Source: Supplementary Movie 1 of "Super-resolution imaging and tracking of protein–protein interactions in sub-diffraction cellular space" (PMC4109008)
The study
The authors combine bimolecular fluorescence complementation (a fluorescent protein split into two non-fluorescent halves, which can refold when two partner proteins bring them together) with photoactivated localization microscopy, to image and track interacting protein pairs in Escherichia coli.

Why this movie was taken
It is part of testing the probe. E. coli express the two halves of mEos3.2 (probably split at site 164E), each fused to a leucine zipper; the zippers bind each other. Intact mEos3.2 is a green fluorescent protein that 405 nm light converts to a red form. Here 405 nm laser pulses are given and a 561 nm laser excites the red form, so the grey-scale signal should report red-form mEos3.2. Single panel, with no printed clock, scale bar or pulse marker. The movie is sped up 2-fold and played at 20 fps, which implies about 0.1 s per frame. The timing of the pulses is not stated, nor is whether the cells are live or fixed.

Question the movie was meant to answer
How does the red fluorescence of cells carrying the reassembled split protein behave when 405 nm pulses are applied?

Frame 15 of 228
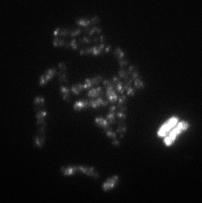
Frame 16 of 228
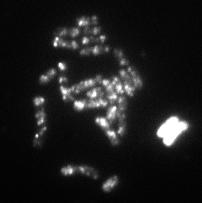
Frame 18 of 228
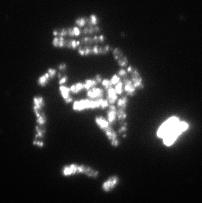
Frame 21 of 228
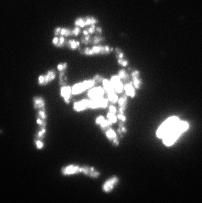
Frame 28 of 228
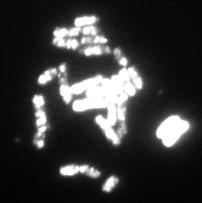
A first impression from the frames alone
Slow climb to the plateau does not match the fast collapse, so one emitting state is not enough. Seen: signal climbs for about 5 s before levelling off, yet falls steeply within about 0.3-1 s at frames 76-87, then fades slowly. The second round repeats the steep fall and slow tail. Established: with constant supply and a single first-order loss, the approach to plateau and the decay after supply stops share one rate constant. Inference: at least two populations are needed, for example a short-lived emitting group maintained by 405 nm light and a longer-lived red group that builds up and makes the tail. A short-lived dark or intermediate state in the reassembled barrel could be involved. A ramped, pulsed or drifting 405 nm dose is the simplest rival, and clipping distorts both phases.

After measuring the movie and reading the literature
Split red protein brightens slowly, dims fast
When violet light is switched on, the red glow of these bacteria climbs over several seconds, but when it stops about half the gain is lost within half a second, which one emitting state cannot explain and which may reflect red proteins that blink off and are brought back by violet light.

What cannot be settled comes first: the violet dose was not logged, laser powers were not varied and no intact mEos3.2 was filmed, so the cause is untested. What follows is one field and two violet pulses.

The bacteria carry two halves of mEos3.2 that refold when leucine zippers pair. Violet light turns the protein red. The first reader said the red signal climbs slowly and drops fast, so one emitting state is not enough.

The pattern is real in pixels that never clip. After violet light begins, 14% of the gain appears in one frame, 35% in five and 49% in ten; after it stops, 29%, 52% and 58% are lost. Early loss exceeds early gain in 19 of 19 tiles and drift is negligible. The fall has two phases in both pulses in the field mean, in 17 of 19 tiles for pulse 1 but only 7 of 19 for the shorter second record. Two cautions: in pulse 2 the rise-fall contrast nearly vanishes, and a display gamma could reverse it, though not create the two-phase fall.

A single first-order state fails even with free gamma or a ramped dose (rms 4.95-5.11). That supports the reader's minimum claim. Their example, separate populations with fixed lifetimes, fits less well. One red pool that enters a dark state, returns faster under violet light and bleaches leaves rms 1.03; without violet rescue it leaves 1.96. Trained on pulse 1, it predicts pulse 2 better than two fixed populations in 17 of 19 tiles, and better than a ramped dose in 18 of 19. Pulse 2 also starts higher than pulse 1 after the tail is removed, as rescue predicts, but only in 14 of 19 tiles, and the excess turns negative by 30 frames. A ramp fits pulse 1 alone better (0.91 v 1.04), and residuals are correlated, so model gaps look larger than they are. I put rescue from a dark state at about 55%.

The paper uses the movie only to show photoconversion, with stills in Fig. 2c. Supplementary Figs 1, 2 and 20 and Table 1 give spectra, conversion rate and stills, not decay. Outside it, intact mEos3.2 blinks over seconds, and split GFP shows a fast reversible and a slow permanent decay under the same scheme. Dendra2 counts against violet rescue at low dose.

So this is an expected property in an unreported construct: a warning that violet-driven brightening may overstate new conversion, not a surprise.

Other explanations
1. Two red populations, or a spread of bleaching rates (561 intensity, depth), square dose, no rescue: about 12%. For: two-phase fall. Against: needs a mirrored rise; rms 1.96, or 1.49 with gamma; predicts pulse 2 at 1.74 and 2.00.
2. Two components plus an unlogged slow 405 ramp: about 20%. For: rms 1.26, best on pulse 1 alone (0.91). Against: poor at pulse 2 (2.44), though pulses may differ in dose. Not excluded.
3. One state with an unrecorded 405 time course: about 5%. Inverting the trace at tau of 10 frames or more needs negative drive at the fall; tau 2-5 needs 405 to drop partly and linger over 70 frames.
4. Display gamma: cannot make the two-phase fall (two exponentials win at every gamma from 0.5 to 2) but can REVERSE the rise-fall contrast: at gamma 1.5 half-rise 7 frames, half-fall 9. The headline mismatch is thus weaker evidence than the two-phase fall.
5. Direct glow under 405: an instant term gives no gain in the full fit (BIC 81 v 80), although trained on pulse 1 it predicts pulse 2 slightly better (1.23 v 1.40), so a small glow is not excluded.
6. Green-form intermediates or A/B states shaping the rise: not separable here.

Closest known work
Nearest opened: PMC5871787 (passages read): re-assembled split GFPs, ensemble bleaching with a fast reversible dark phase and a slow irreversible phase, fitted with the same bright-dark-bleached scheme. Differs: green split GFP, 488 nm, no photoconversion, no 405 on/off.
PMC7536177 (passages): intact mEos3.2 single molecules blink with cycles of seconds; cites Annibale 2010 on mEos2 red form re-activating after a long dark state (not opened). 
PMC4051587 (passages): Dendra2 bleaching plus a reversible dark state, return mostly thermal, sped by 405 only above about 10 W/cm2: counts against my reading.
PMC3520911 (passages): mEos2 blinking in fixed E. coli. PMC6260607 (passages): reversible switching of red mEos2. PMC10933604 (passages): mEos4b green A/B states and biphasic conversion. PMC4070983 (abstract only): BiFC-PALM with PAmCherry1.
One guessed id each in checks was not in the open collection.
Left as new: only that split, zipper-paired mEos3.2 in E. coli shows these kinetics across 405 on and off.

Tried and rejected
Single-state fits with gamma or ramp. Three signed linear components (rms 1.89). Green-pool depletion (no gain). Instant 405 glow (no gain in full fit). Ramp plus gamma (1.25, predicts pulse 2 at 2.64). Pixel noise against mean as a gamma test: log slope 2.1, where a linear display predicts about 1; blinking, codec or a non-linear display could do this, so gamma stays open. Glass spots: too faint. Other movies as controls: wrong construct and regime.

